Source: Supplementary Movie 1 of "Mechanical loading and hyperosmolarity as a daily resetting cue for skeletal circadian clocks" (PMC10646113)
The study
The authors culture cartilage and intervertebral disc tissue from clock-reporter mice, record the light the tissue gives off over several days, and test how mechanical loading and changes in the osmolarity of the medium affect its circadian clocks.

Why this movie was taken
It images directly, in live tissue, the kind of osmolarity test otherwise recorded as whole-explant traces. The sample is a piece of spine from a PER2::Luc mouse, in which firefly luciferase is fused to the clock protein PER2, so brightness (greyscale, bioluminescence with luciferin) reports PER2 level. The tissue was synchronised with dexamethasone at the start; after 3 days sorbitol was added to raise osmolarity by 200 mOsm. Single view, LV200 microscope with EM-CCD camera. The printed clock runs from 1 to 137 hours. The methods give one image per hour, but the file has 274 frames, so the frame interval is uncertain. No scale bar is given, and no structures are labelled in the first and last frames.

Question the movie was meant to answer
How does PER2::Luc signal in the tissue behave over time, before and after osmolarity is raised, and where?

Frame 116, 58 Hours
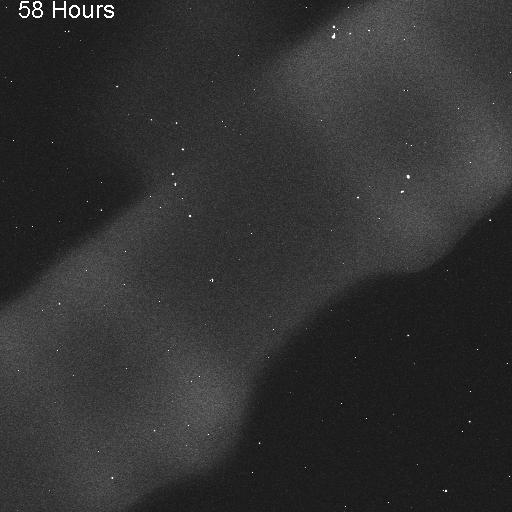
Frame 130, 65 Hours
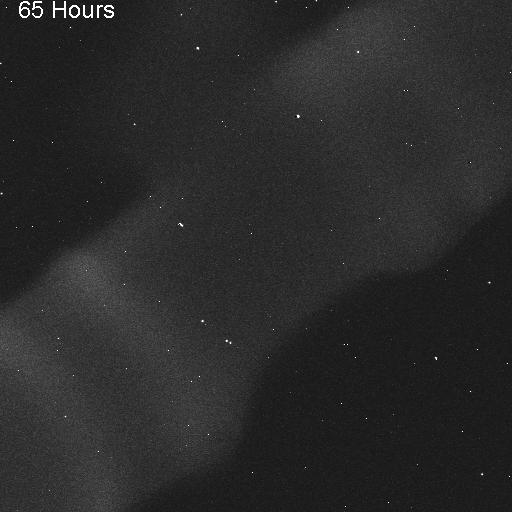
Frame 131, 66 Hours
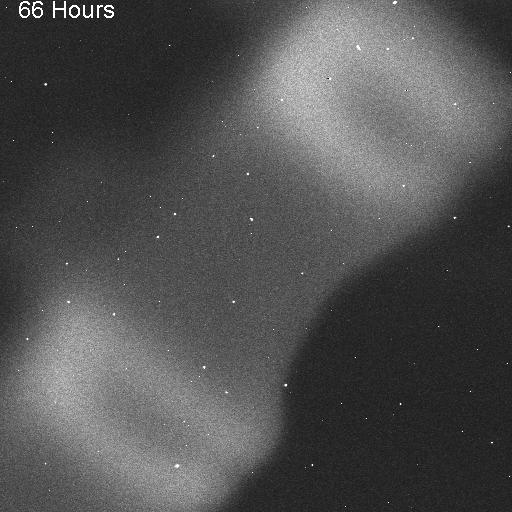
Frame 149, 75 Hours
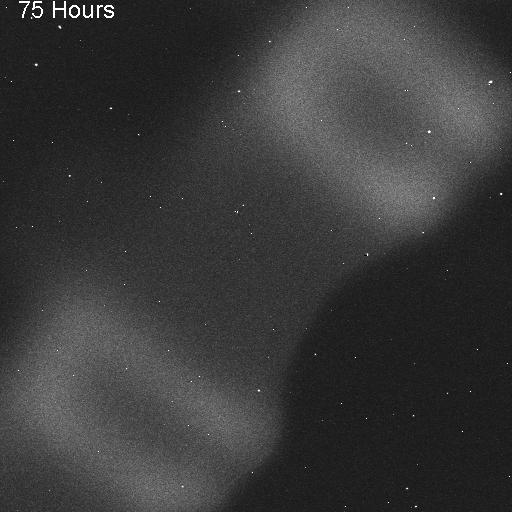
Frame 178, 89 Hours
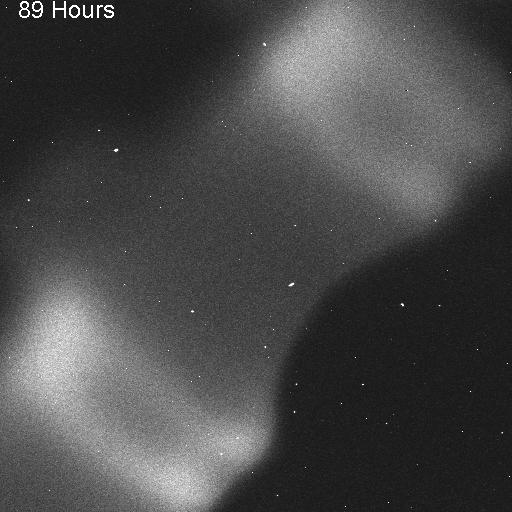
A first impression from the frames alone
The direction of the phase shift is undecided: an hours-long unrecorded gap would turn the apparent advance into a small delay, mainly of the leading disc. Frames: the only handling-like jump is between the 65 and 66 hour labels, and none is seen at 72 hours, when sorbitol was due. Troughs go from about 61-62 to 80 hours in the leading disc and from about 64 to 80-83 in the other, which looks like an advance of several hours. Inference: if the label only counts images and sorbitol was added at a true 72 hours, about 6-7 hours are missing. The intervals then become roughly 24.5-25.5 hours in the leading disc and 22.5-25.5 in the other, against a pace near 23. On that reading the tissue barely shifts, or the leading disc is held back until the lagging one catches up. That is the opposite of my earlier reading, in which the lagging disc jumps forward. The convergence of the two discs stands either way, but its mechanism and any phase-response reading do not. '3 days' may be rounded or counted from before imaging, which would shrink the gap.

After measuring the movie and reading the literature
Clock shift unreadable across joined recordings
In this one movie the daily clocks of two spinal discs seem to jump forward by five to seven hours after sorbitol, but the film is two recordings joined under a label that cannot show a pause, so the size and even the direction of the jump cannot be read from it.

The decisive test, original timestamps, cannot be run: neither they nor the sorbitol time is in the material, and there is one movie with no control. What follows concerns one specimen, two discs and one break.

The segment of mouse spine carries two discs whose PER2::Luc glow rises and falls about daily. The first reader held that the apparent forward jump after sorbitol depends on how long the camera was off. The pixels bear out that dependence. They do not settle the length.

Frames 130 and 131 belong to two recordings. The specimen is rotated and refocused, and the frame difference is nearly four times that of any of the other 272 transitions. Afterglow appears at the start of each segment, as if the dish had just been in light. The label counts straight on.

On the label the interval across the break is 17.5 h in the leading disc and 16.1 h in the other, 5.1 and 7.2 h shorter than the previous cycle. Every pre/post tile pairing agrees that it is short, 704 of 704 and 374 of 374, though pairings are not independent and the last trough of the other disc is edge-limited in 9 of 22 tiles. Gaps of about 5 and 7 h would cancel the advance; 7 h would leave the leading disc about 2 h late.

For missing hours: both discs are 3-4 times brighter after the break, more than the earlier rhythm achieves in under about 3-5 h, with no comparable lasting gain. The tissue also behaves like explants treated while rising or at peak, not at trough. And 65 + 7 and 137 + 7 h match the stated 3 and 6 days.

Against a long gap: the paper's phase-response curve implies about 3 h missing (0-6.4 h), and a gap of 6.5 h or more in only 5% of draws. At 3 h both discs are still advanced. The weakest local brightening, 1.55-fold, could be handling alone, and control explants spike at medium changes. The disc ratio at restart fits neither 0 nor 7 h.

I put at least 3 h missing at 65% and about 7 h at 30%. The advance is thus probably overstated by the splice; a delay is possible but is not the likelier reading. Convergence (lag 2.2 to 0.8 h) is independent of the gap, but tile ranges overlap and the lag is 1.6 h one trough later. Whether sorbitol or handling causes any shift is untested.

The nearest paper is the source itself: it reports phase-dependent shifts in whole explants, takes none from this movie and mentions no gap. What remains is a caution about one film.

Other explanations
1. Gap under about 3 h with a real advance of roughly 2-7 h (35%). FOR: for 2 of 2 discs the curve predicts direction and order with almost no gap (3.8 and 5.0 h predicted, 4.6 and 6.7 h observed), and '3 days' may be a rounded 65 h. AGAINST: the 3-4-fold step, and the strong rhythm although the other disc would have been treated near its trough.
2. Frame interval or exposure changed at the break (under 5%). AGAINST: similar speck rate and cycles of 23-24 h afterwards.
3. Step mainly optical, from tilt and focus (15%; it concerns the step only and could hold under either gap). FOR: disc ratio 1.25 to 0.93 and the wide range of tile steps. AGAINST: trough levels nearly unchanged and bone brightens too.
4. Handling, not sorbitol, causes whatever shift there is (untested, no control movie). Medium alone shifts PER2::LUC atrium in a phase-dependent way.

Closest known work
Nearest: PMC10646113 (opened, the source) shows phase-dependent shifts of whole IVD explants after +200 mOsm. Left as new: only the caution that this movie cannot give a phase shift, plus per-disc timings.
PMC5446006 (opened in passages): EM-CCD imaging of PER2::Luc IVD, period 23.9 h; same tissue and reporter, no osmotic shift in the passages read.
PMC3479129 (opened in passages): medium treatment alone shifts PER2::LUC atrium depending on timing; same handling concern, different tissue.
doi 10.1089/ars.2021.0059 (osmotic resetting in fibroblasts): known only from the peer-review file, not opened.
A search on recording gaps found nothing closer.

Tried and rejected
Pattern matching to date frame 131: best match is late falling phase (95.5 h) with a large residual (0.18), and frames 132-150 match similar times, so it cannot date the gap; it did not support 7 h. Disc ratio as a clock: 0.93 fits neither 0 nor 7 h. Afterglow as a clock: dates handling to just before frame 131, not the end of the first recording. Duplicate frames: none. Drift after the break: at most about 0.4 px to frame 226, then up to 10 px by frame 266, after the two post-break troughs used. Saturation: 23-33% of pixels in the earliest sampled frames, about 0.1% at the troughs. Phase-response simulation: error sizes are my assumptions; it lowered my probabilities for 3 h or more (75 to 65%) and for about 7 h (45 to 30%).

